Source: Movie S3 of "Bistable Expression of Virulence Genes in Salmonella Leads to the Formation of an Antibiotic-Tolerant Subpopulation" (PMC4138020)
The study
The authors grow clonal Salmonella typhimurium in a microfluidic device, follow single cells by time-lapse microscopy, and compare expression of the virulence system ttss-1 (type three secretion system 1) with each cell's fate under antibiotics.

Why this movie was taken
Most experiments used ciprofloxacin; this one uses kanamycin (16 µg/ml, about 2x MIC), an antibiotic of a different class. Cells sit in narrow dead-end channels, about 1 µm wide and 25 µm long, that open into a main trench with flowing medium; the innermost (bottom) cell can be followed throughout. The methods give a flagella mutant (X8602) for microscopy, carrying a GFP reporter for the sicA promoter (ttss-1 expression). Images are phase contrast with GFP, apparently overlaid in green. Seven channels are visible. The label at top left gives the medium (LB, spent LB, spent LB + kanamycin, LB; spent LB is used to induce ttss-1) and time (hh:mm:ss). One frame per 5 min, 37°C, 0 to 20 h 40 min. Scale bar 4 µm.

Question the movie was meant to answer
How do growth, division and GFP signal of individual cells behave before, during and after kanamycin, and is fate after the drug related to GFP signal?

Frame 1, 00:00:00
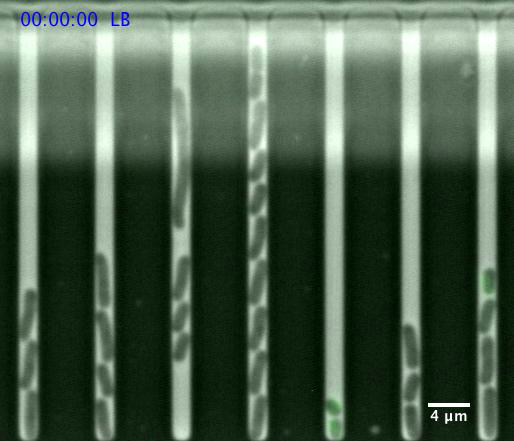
These *Salmonella* are genetically identical, yet each can either keep its virulence system, ttss-1, off or turn it on. The sicA promoter drives GFP, so signal reports ttss-1 expression; because GFP is usually stable and lost mainly by dilution through growth, it also records recent history. From other work, ttss-1 is bistable, induced as cultures approach stationary phase, and costly enough to slow growth (PMC3145796). Each dead-end channel is fed by diffusion from the trench, and dividing cells push their relatives toward the opening while the innermost cell stays. Kanamycin enters cells with the help of the membrane's proton motive force and binds the 30S ribosomal subunit, causing mistranslation. The test is whether slow-growing, ttss-1-expressing cells survive it better.

In LB, most cells are GFP-negative rods a few micrometres long, lined up end to end as expected of dividing lineages, though a single frame cannot show growth rate. Three cells are clearly GFP-positive before spent LB arrives: the short pair alone in one channel, probably sisters, and the outermost cell of a channel whose deeper cells are dim or off. Their expression probably carries over from preculture, and their small size fits slow growth without proving it. One GFP-negative cell, about 13 µm long, is a filament that has probably grown without dividing. (Lengths follow the scale bar, which makes the channels about 40 rather than 25 µm long, so ratios are firmer than absolute sizes.)

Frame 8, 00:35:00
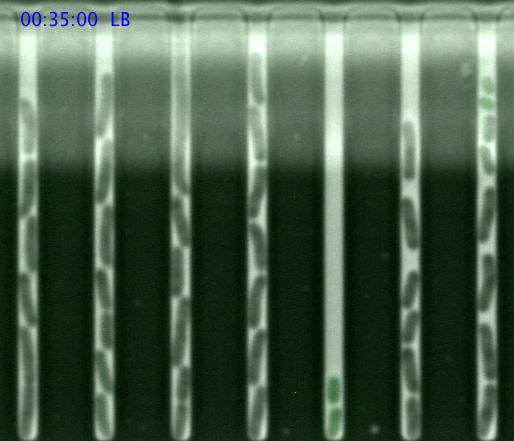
Fresh LB keeps the GFP-negative lineages in fast growth: one goes from three cells to about six in 35 min, with total length slightly more than doubling, so the doubling time is near 30 min. In the fullest channel growth pushes outer cells into the trench, and those left are longer than before, probably as cell size adjusts to rich medium. The filament is still undivided and now reaches the opening, while the cells behind it have multiplied and filled the dead end.

The ttss-1-expressing cells lag, which supports the earlier guess of slow growth. The isolated pair lengthens roughly 1.5-fold but does not divide, and its signal falls by about a third. That is what dilution alone would give, so these two cells are probably making little new GFP. The outermost GFP-positive cell divides between 10 and 20 min with almost no net growth, leaving two very short daughters that both inherit GFP. Its weakly positive neighbour roughly doubles and divides. Both GFP groups get the same medium, so the cost probably lies within the cells, although pre-existing damage could also slow them.

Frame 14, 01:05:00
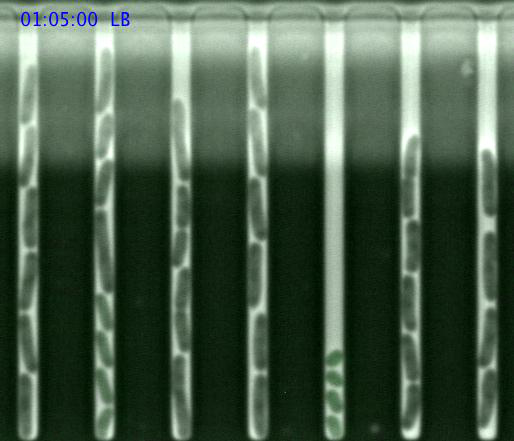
A new GFP-positive lineage appears while the cells are still in LB. The two innermost cells of one channel, faintly positive at best at 00:35, become four clearly positive short rods by 00:50, probably all from one ancestor. Their signal rises although their total length grows about 1.6-fold, so GFP production or maturation is outpacing dilution. Innermost cells in most other channels stay off, so depth in the channel cannot by itself explain the switch. A chance activation passed on at division fits bistability better, though the promoter may have fired earlier than the signal shows.

These cells now double in roughly 45 min, against about 30 min for GFP-negative lineages. The isolated pair finally divides between 00:45 and 00:50, making four very short cells that then barely elongate, which strengthens the link between expression and slow growth.

Elsewhere, growing GFP-negative relatives push the outermost GFP-positive cells into the trench by 00:50, so position, not death, removes them. The filament also leaves.

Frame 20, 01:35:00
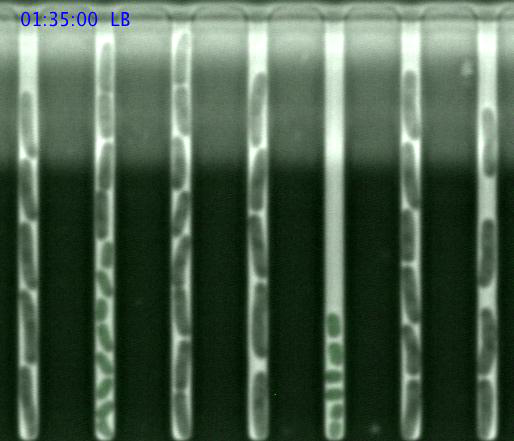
The ttss-1-expressing state is being inherited through another round of division in LB. In the lineage that switched on earlier, four GFP-positive cells become about eight, mostly between 01:15 and 01:35. All daughters keep signal, while the cells just outside them stay GFP-negative, so neighbours in the same medium hold different states. Signal in the deepest of these cells about doubles over the interval although growth dilutes it, so the promoter is probably still active, unless late GFP maturation contributes.

Division outruns growth here: cell number doubles, but the stretch of channel the lineage fills grows only about 1.4-fold (an underestimate, since cells tilt and overlap), leaving short rods of about 2.5 µm. Growth may be slowing as the expression burden accumulates. The isolated GFP-positive group also grows about 1.4-fold, from four cells to six, so its earlier near-standstill was a temporary lag rather than arrest; some daughters are under 2 µm long and lie crosswise.

Meanwhile innermost GFP-negative cells divide and regain full length in about 30 min, roughly twice as fast.

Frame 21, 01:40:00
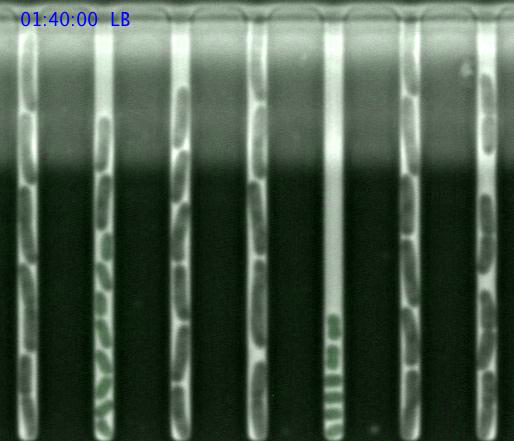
The GFP-negative cells are now in full exponential growth: in several channels their length rises about 15–17% in 5 min, so mass would double in roughly 23 min, somewhat faster than the earlier 30 min estimate. In the sparsest channel, constrictions form at mid-length in all four cells almost together, each cell having just lengthened. Such synchrony probably means they are close relatives still in step in their division cycles.

The ttss-1-expressing lineage next to GFP-negative relatives stretches only about 5% and shows no clear new division, while the two negative cells just outside it each lengthen about 16%. Shared position and medium again point to a cost within the expressing cells, though tilting hides some of their growth. The isolated GFP-positive group keeps six cells; its inner members turn crosswise, so its unchanged span does not mean arrest.

In two channels, the two outermost GFP-negative cells are lost into the trench, consistent with pushing from behind and flow, not death.

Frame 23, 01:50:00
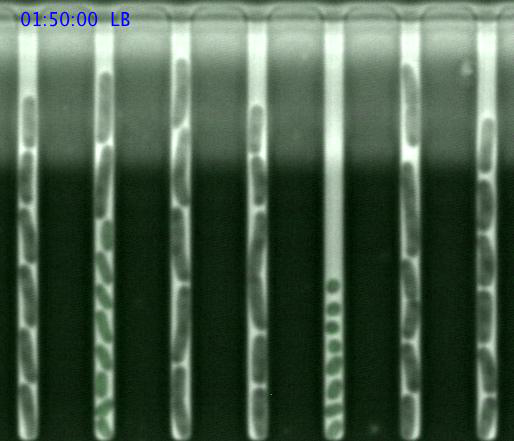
The ttss-1-expressing cells are still dividing, but with so little growth that their daughters become almost spherical. In the isolated group, the two outermost cells, each about 2.4 µm long, both divide by 01:45. Six cells become eight, and the four new daughters stay GFP-positive at about 1.5 µm, barely longer than they are wide. This supports the earlier view that the group is not arrested. Probably chromosomes already replicated let division proceed while mass accumulates slowly. The group now fills more of its channel, but mainly through looser packing and turning of crosswise cells.

The GFP-negative cells instead keep size and division in balance. Those in one full channel lengthen about a third in 10 min without dividing (mass doubling near 24 min), while the three inner constricted cells of the sparsest channel finish dividing by 01:45 and their daughters elongate at once. Beside GFP-negative neighbours that lengthen about 30%, the mixed channel's expressing lineage extends only about 6%, with no clear division, so the growth cost persists.

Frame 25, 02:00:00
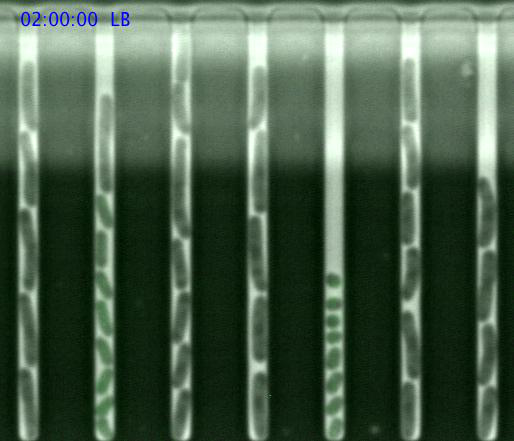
The two ttss-1-expressing lineages now differ from each other as well as from the fast-growing GFP-negative cells. In the mixed channel the eight GFP-positive cells stretch about 12% in 10 min without a clear division, up from about 6%, though some of this may come from changes in tilt. The isolated group still has eight cells and extends only about 3%, within measurement error, despite empty channel ahead, so crowding cannot explain its slowness. Being GFP-positive thus does not set one fixed growth rate; expression history, burden or earlier damage may differ.

GFP-negative cells lengthen about 30% over the same 10 min. In one channel the two innermost, longest cells constrict by 01:55 and form four daughters by 02:00.

Several outer GFP-negative cells are lost into the trench. The mixed channel keeps just one beside its expressing lineage, because position at the dead end shelters slow growers from being displaced by faster relatives.

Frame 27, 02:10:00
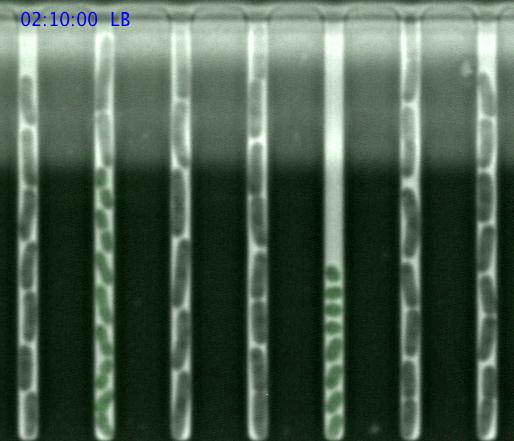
The ttss-1-expressing lineage in the mixed channel has begun its next round of division, but out of step. Only its two outermost cells divide between 02:05 and 02:10, raising eight cells to ten. They divide at a little under 4 µm, and their four daughters, about 2 µm long, keep clear GFP signal. The lineage lengthens about 11%, as in the previous interval, whereas the GFP-negative cell outside it grows about a third and divides. The lower growth rate therefore persists across a division, with no sign yet of return to the fast state.

GFP-negative cells divide at about twice that length. In the channel with most free space, all four divide or deeply constrict by 02:10 and their span grows about 40%, a doubling time near 20–25 min. The staggered expressing lineage probably reflects cell-to-cell differences in growth rate.

The isolated group stays at eight cells and extends about 5%, so it is at most creeping forward.

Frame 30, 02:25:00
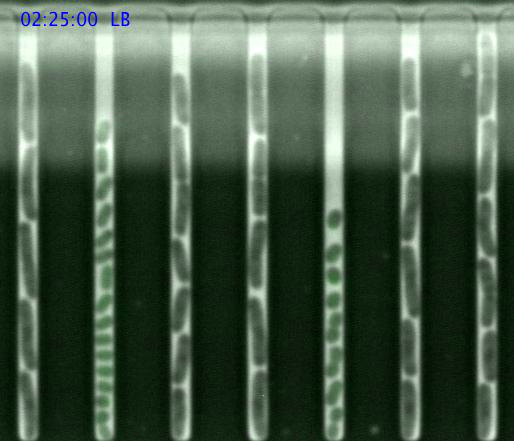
The ttss-1-expressing lineages are both still cycling, so low growth has not meant leaving the division cycle. In the mixed channel, the division round begun by the outer cells spreads inward: ten GFP-positive cells become about 15 (crosswise packing makes the count approximate), with much of the rise by 02:15. Their span increases only about 17%, an underestimate because many short daughters turn across the channel.

In the isolated group, about three of the four inner cells divide between 02:20 and 02:25, giving about 11 cells. The four outer cells, born near 01:45, remain undivided after 40 min. The group's late jump in span comes mainly from loosening and reorientation, not faster growth.

Innermost GFP-negative cells lengthen roughly 40–55% in 15 min, a doubling time of about 24–30 min.

The last two GFP-negative cells of the mixed channel are lost to the trench by 02:20. The expressers behind them, holding the dead end, now form the whole surviving population there, despite growing more slowly.

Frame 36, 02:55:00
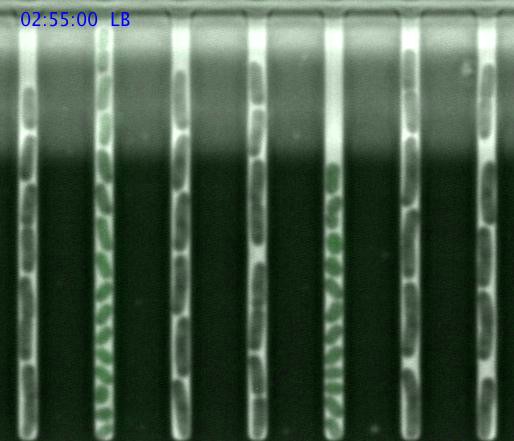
The ttss-1-expressing cells now put on length faster than they divide, reversing the earlier pattern. In the mixed channel, about 15 GFP-positive cells become only about 16, but the outer ones lengthen from roughly 2.4 to 3.2 µm and the lineage reaches the opening. Its span stays flat until 02:40 while short cells pack crosswise, then expands by about a quarter. That late surge is partly cells turning lengthwise as they elongate, so it overstates any speeding up. Expression is also starting to diverge: some of these longer outer cells carry about half the signal of the brightest deeper ones.

In the isolated group, the span first shrinks without losing cells, confirming that the jump at 02:25 was loose packing, then grows about 1.3-fold. Its outermost cell lengthens about 1.5-fold, and the next is constricted mid-cell by 02:55, some 70 min after birth. Size is probably recovering after divisions that outran growth, with ttss-1 not necessarily off, since GFP remains clear.

GFP-negative innermost cells complete at least one division in these 30 min, remain off, and keep losing outer relatives to the trench.

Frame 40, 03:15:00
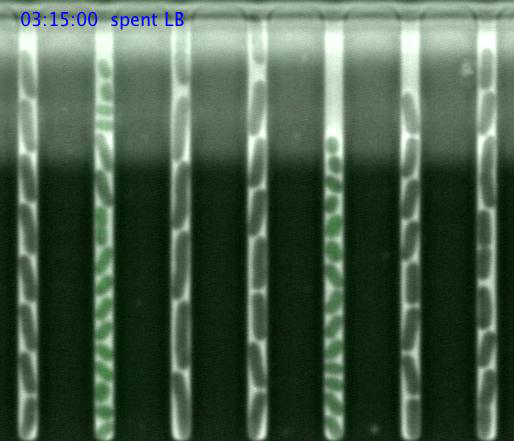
The switch to spent LB, which begins at 03:00, halts the GFP-negative cells within 5–10 min: undivided ones lengthen about 15% by the first spent-LB frame and then hardly at all, where LB growth would have given about 75% over the 20 min. Several long cells nevertheless finish dividing, so two innermost cells of about 7 µm each become pairs of roughly 4 µm. Nutrient depletion probably triggers ppGpp and cuts ribosome production, while chromosomes already replicated allow committed divisions to finish.

The ttss-1-expressing cells show the same reductive division. In the mixed channel, the two outermost cells that remain become four short daughters by 03:05, two of which turn crosswise. In the isolated group, the constricted cell and its outer neighbour also divide, with the span rising only about 9%. Spent LB has thus largely erased the growth gap between the two states. In the mixed channel's innermost expressers, signal climbs about a quarter as dilution stops, so GFP is still being made or maturing.

No GFP-negative lineage visibly switches on yet, as expected if ttss-1 activation and GFP maturation take longer than 15 min.

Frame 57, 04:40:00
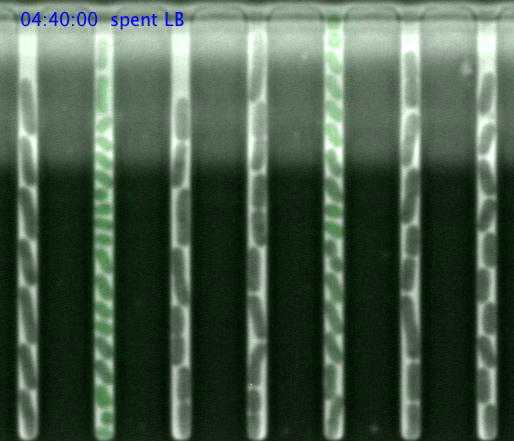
Spent LB causes a stall rather than a lasting arrest. The GFP-negative cells barely change length from 03:15 to about 04:00 (nearer 04:25 in one channel), then elongate again and divide by 04:40 at small sizes, leaving many cells only about 2–3.5 µm long. They have probably adjusted their metabolism to poorer nutrients after a starvation-like response.

During the stall the ttss-1-expressing cells brighten, the outer expressers of the mixed channel most, so GFP synthesis outpaces slow dilution. Spent LB may also be raising promoter activity.

The isolated expressing group resumes growth sooner: after a pause to about 03:30, its span grows roughly 1.3-fold by 04:10 and it reaches the opening by 04:25. So the growth gap I called "erased" at 03:15 does not stay closed, and here expressers briefly lead, although crosswise packing makes their growth rate uncertain.

Expression is also diverging within these lineages. The isolated group's deepest cells are longer and dimmer by 04:40, while relatives further out keep stronger signal; in the mixed channel, weakly positive longer cells are pushed outward. Reduced promoter activity plus dilution is likely, but full switch-off is unproven. No GFP-negative lineage clearly turns on yet.

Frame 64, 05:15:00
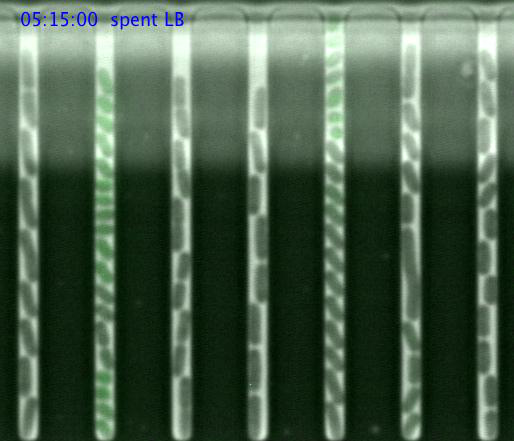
Within the ttss-1-expressing lineages, growth now tracks current signal. In the mixed channel, the brightest innermost cells extend only about 1.25-fold in 35 min, while two dimmer cells just outside them become about four and their stretch grows roughly 1.8-fold (tilt makes this approximate). In the isolated group, the dim deep cells rise from about seven to twelve, carrying the few brighter relatives outward; one of these divides into two nearly round daughters. The cost of expression is thus visible again in spent LB, and dimmer cells have probably lowered sicA promoter activity and are diluting their GFP, though residual signal leaves full switch-off unproven.

GFP-negative cells resume steady growth, doubling in about 40–45 min, slower than in LB.

In one previously negative channel, the innermost cells become short, slanted and faintly GFP-positive by 05:15. This is probably a first new activation, over two hours after the switch, but still needs confirmation. A cell further out in that channel elongates about 1.4-fold without dividing.

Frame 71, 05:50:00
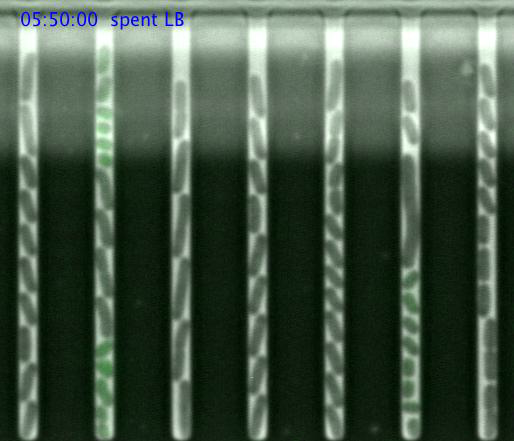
The late ttss-1 activation now looks real. In the previously negative channel, the four innermost cells become eight short rods, mostly by 05:40, and their GFP strengthens even as growth dilutes it, so new synthesis or maturation is outpacing dilution. The whole clonal group lights up, which suggests that a common ancestor triggered before 05:15. Its span grows about 1.4-fold while cell number doubles, repeating the small-cell pattern seen in LB. The filament just outside stays negative and undivided, lengthening only about 1.3-fold, so slow growth alone does not mean expression; a division defect or damage is possible.

Reversion also gains support. In the mixed channel, the four dimmer cells roughly double in length without dividing and fade almost to the negative level, against about 1.35-fold for the GFP-positive cells deeper in. The once-isolated group has now reached the GFP-negative level: its bright members have left through the opening and its inner cells have diluted their signal.

The fastest GFP-negative cells now double in about 35 min.

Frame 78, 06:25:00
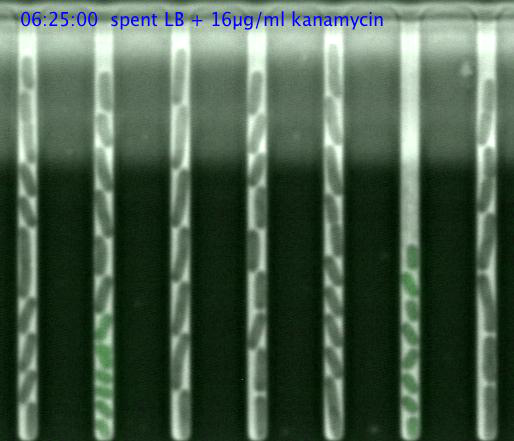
Kanamycin, present from 05:55, has not yet stopped the GFP-negative cells. Several innermost cells divide between 06:10 and 06:25, and one lineage still lengthens about 1.3-fold in those 15 min, close to its drug-free pace. Such a lag fits other work: early uptake is quick, but killing follows a second phase of uptake, and mistranslated membrane proteins take up to about half an hour to make pores, although the exact lethal step is debated (PMC7406350).

The newly activated ttss-1 lineage extends about 1.15-fold by 06:10, then stalls at about eight cells with free space ahead, while its GFP about doubles, so protein synthesis goes on without growth. The mixed channel's expressers still extend about 1.16-fold after 06:10, so expression alone does not explain the stall; drug, burden or looser packing could contribute.

In the mixed channel, the four faded cells divide into short daughters now near the GFP-negative level, strengthening the case for reversion, and push their brighter outer relatives out.

The filament stops lengthening, then vanishes with its outer neighbours between 06:00 and 06:05. Lysis or ejection is possible, but its earlier abnormal growth makes kanamycin an uncertain cause.

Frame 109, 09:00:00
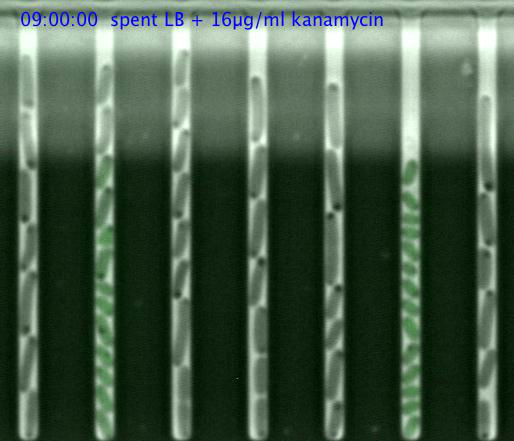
Kanamycin now separates the two states: GFP-negative cells stop, while ttss-1-expressing cells slow down but keep growing. In the GFP-negative channels, growth declines from about 06:30, dense spots appear from about 06:50, mostly at cell poles, and by 07:40 most cells neither lengthen nor divide, holding nearly the same positions to 09:00. The spots are probably aggregates of mistranslated protein, as another aminoglycoside, streptomycin, causes in *E. coli* (PMC6112618), though other inclusions are possible. Arrest is not yet proof of death.

In the mixed channel, the expressers' stretch grows about 2.2-fold in 155 min, displacing arrested GFP-negative relatives into the trench. Their doubling time lengthens from roughly 1.5 h to 3–4 h, so the drug or lasting poor nutrition slows them too. The newly activated lineage goes from eight cells to about 14, mostly by 08:10, but its total cell area rises only about 1.4-fold, so these are again small-cell divisions; its late jump in span is largely loosening.

Clear GFP persists, and few expressers carry spots, although some in the mixed channel do, so protection is incomplete. The reverted relatives arrest in the same channel, which argues against a difference in local drug supply. Already slow growth probably reduced drug uptake or mistranslation load before the arrest, but whether that or ttss-1-associated physiology protects them is unresolved.

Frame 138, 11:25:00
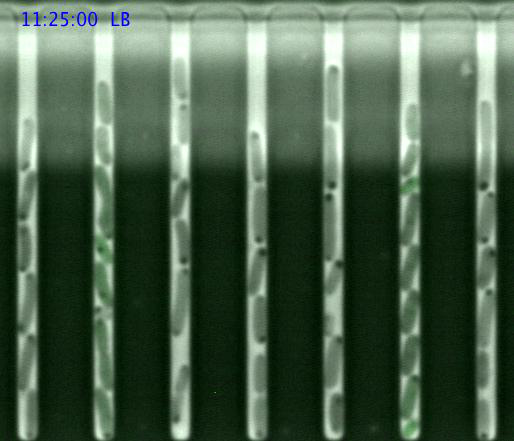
Returning to LB separates slow recovery from lasting arrest. In the first hour, both ttss-1-expressing lineages still double in only about 3.5 h, near their rate under the drug. By the last hour before 11:25 the mixed channel's cells double in about 2 h and the former newly activated lineage in about 1 h. That lineage extends about 1.4-fold by 10:35 and reaches the opening; relatives then leave, and the roughly nine cells remaining at 11:25 are mostly elongated rods about 4–5 µm long. In the mixed channel, expressers also lengthen and push outer cells out. Their GFP fades as they grow, consistent with dilution and probably reduced sicA promoter activity in fresh LB. A few cells stay short and bright, including the innermost one, so they have probably diluted little GFP.

Recovery is not universal: a small, dark remnant in the mixed channel suggests that at least one cell has died.

GFP-negative cells neither lengthen nor divide during about two hours without drug. Their polar spots persist, some cells turn pale or shrunken by 11:25, probably from lysis, and others shift or leave without growth. Irreversible ribosomal and membrane damage now seems likely, although very late regrowth remains possible.

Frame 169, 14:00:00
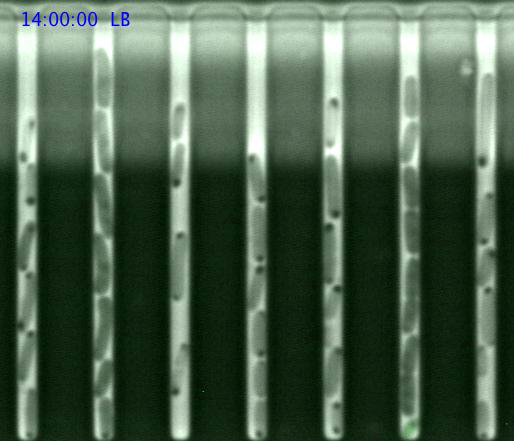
The survivors descended from ttss-1-expressing cells are returning to the fast-growing, GFP-negative state. In the mixed channel, doubling time falls from over 90 min near 11:50 to about 70 min between 12:00 and 13:00 and about 50 min by 14:00, and the growing cells push one bright, spotted cell and the dark remnant out by 13:10. Growth is probably speeding up as ribosomes recover and the expression burden is diluted. By 14:00 the seven cells there are mostly long, smooth rods with almost no GFP, which fits dilution with little new sicA promoter activity.

In the other surviving channel, the cells recover sooner, doubling in about 33 min by 13:00–14:00. They also divide and fade, and two are constricted at 14:00. The innermost bright cell, however, stays about 2 µm long. Its signal holds steady for hours, so bleaching or GFP breakdown does not explain the fading of its relatives; they lose GFP by growing. Signal here need not mean active expression; this cell may be dormant or dead. Expression at exposure therefore favours regrowth without guaranteeing it.

GFP-negative cells still do not grow after over four hours without drug. More turn pale around persisting polar spots, including an innermost one by 14:00, consistent with lysis and strengthening the case for death.

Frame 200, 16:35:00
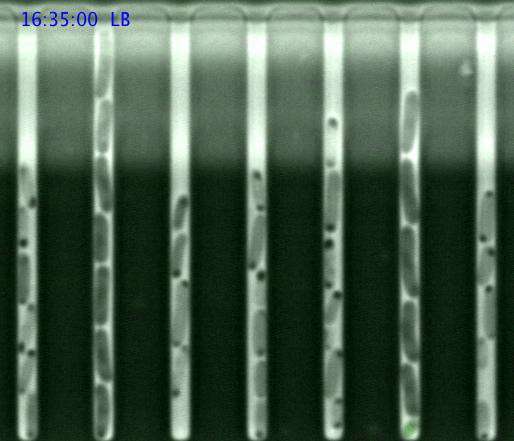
The survivors descended from ttss-1-expressing cells now sustain ordinary growth and division in LB. In the mixed channel, the two innermost cells lengthen roughly 1.6-fold between 14:00 and 14:25, and by 15:00–16:00 doubling takes about 27 min, close to the drug-free rate, some six hours after kanamycin was removed. Cell number there stays at about seven, so relatives must be leaving through the opening. In the other surviving channel, the constricted inner cell divides by 14:05, growth levels off near a 30 min doubling, and at 16:35 most rods are about 5–6 µm long, longer than at 11:25. Regained growth rate and no visible GFP suggest that ribosome function has recovered and the sicA promoter is largely off. Survival therefore probably reflected a temporary state rather than resistance, although these cells are not rechallenged.

The short bright innermost cell still neither grows nor fades. Retained GFP argues against full lysis but does not show viability.

GFP-negative cells remain arrested after about seven hours without drug. Some pale or leave, and those in two channels slide deeper without lengthening, filling gaps. Death is now the likeliest reading.

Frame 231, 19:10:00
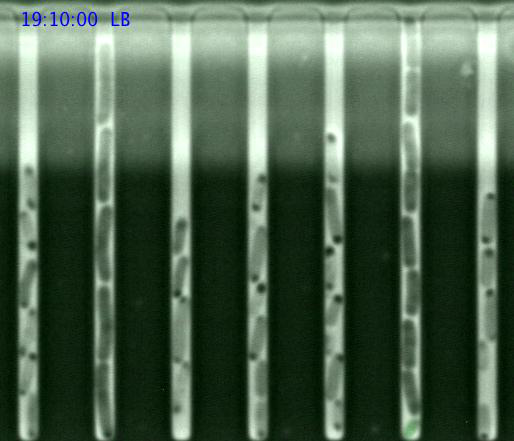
The survivors descended from ttss-1-expressing cells keep growing at close to the drug-free LB rate, so their translation machinery has probably recovered. In the mixed channel, the number of cells behind the opening rises and falls between about five and eight with each round of division and loss, so the five seen at 19:10 are mostly a phase of that cycle. Division there is less regular than growth: the innermost cell reaches about 12 µm before dividing at 19:10, whereas drug-free LB cells divided at about 8–9 µm. In the other surviving channel, neighbours constrict nearly together at 18:45, divide by 18:50, and their descendants divide again by 19:10. Such near synchrony suggests close relatives, and two rounds within about 20–25 min of each other fit full-speed growth. Cells leave through the opening between divisions, so the count understates growth. GFP stays undetectable, with no sign of ttss-1 reactivation.

Their short innermost relative still neither grows nor loses GFP, so its fate remains unresolved.

GFP-negative cells show no regrowth about ten hours after kanamycin. They keep their polar spots and slide a little deeper in some channels without lengthening, which makes delayed recovery increasingly unlikely.

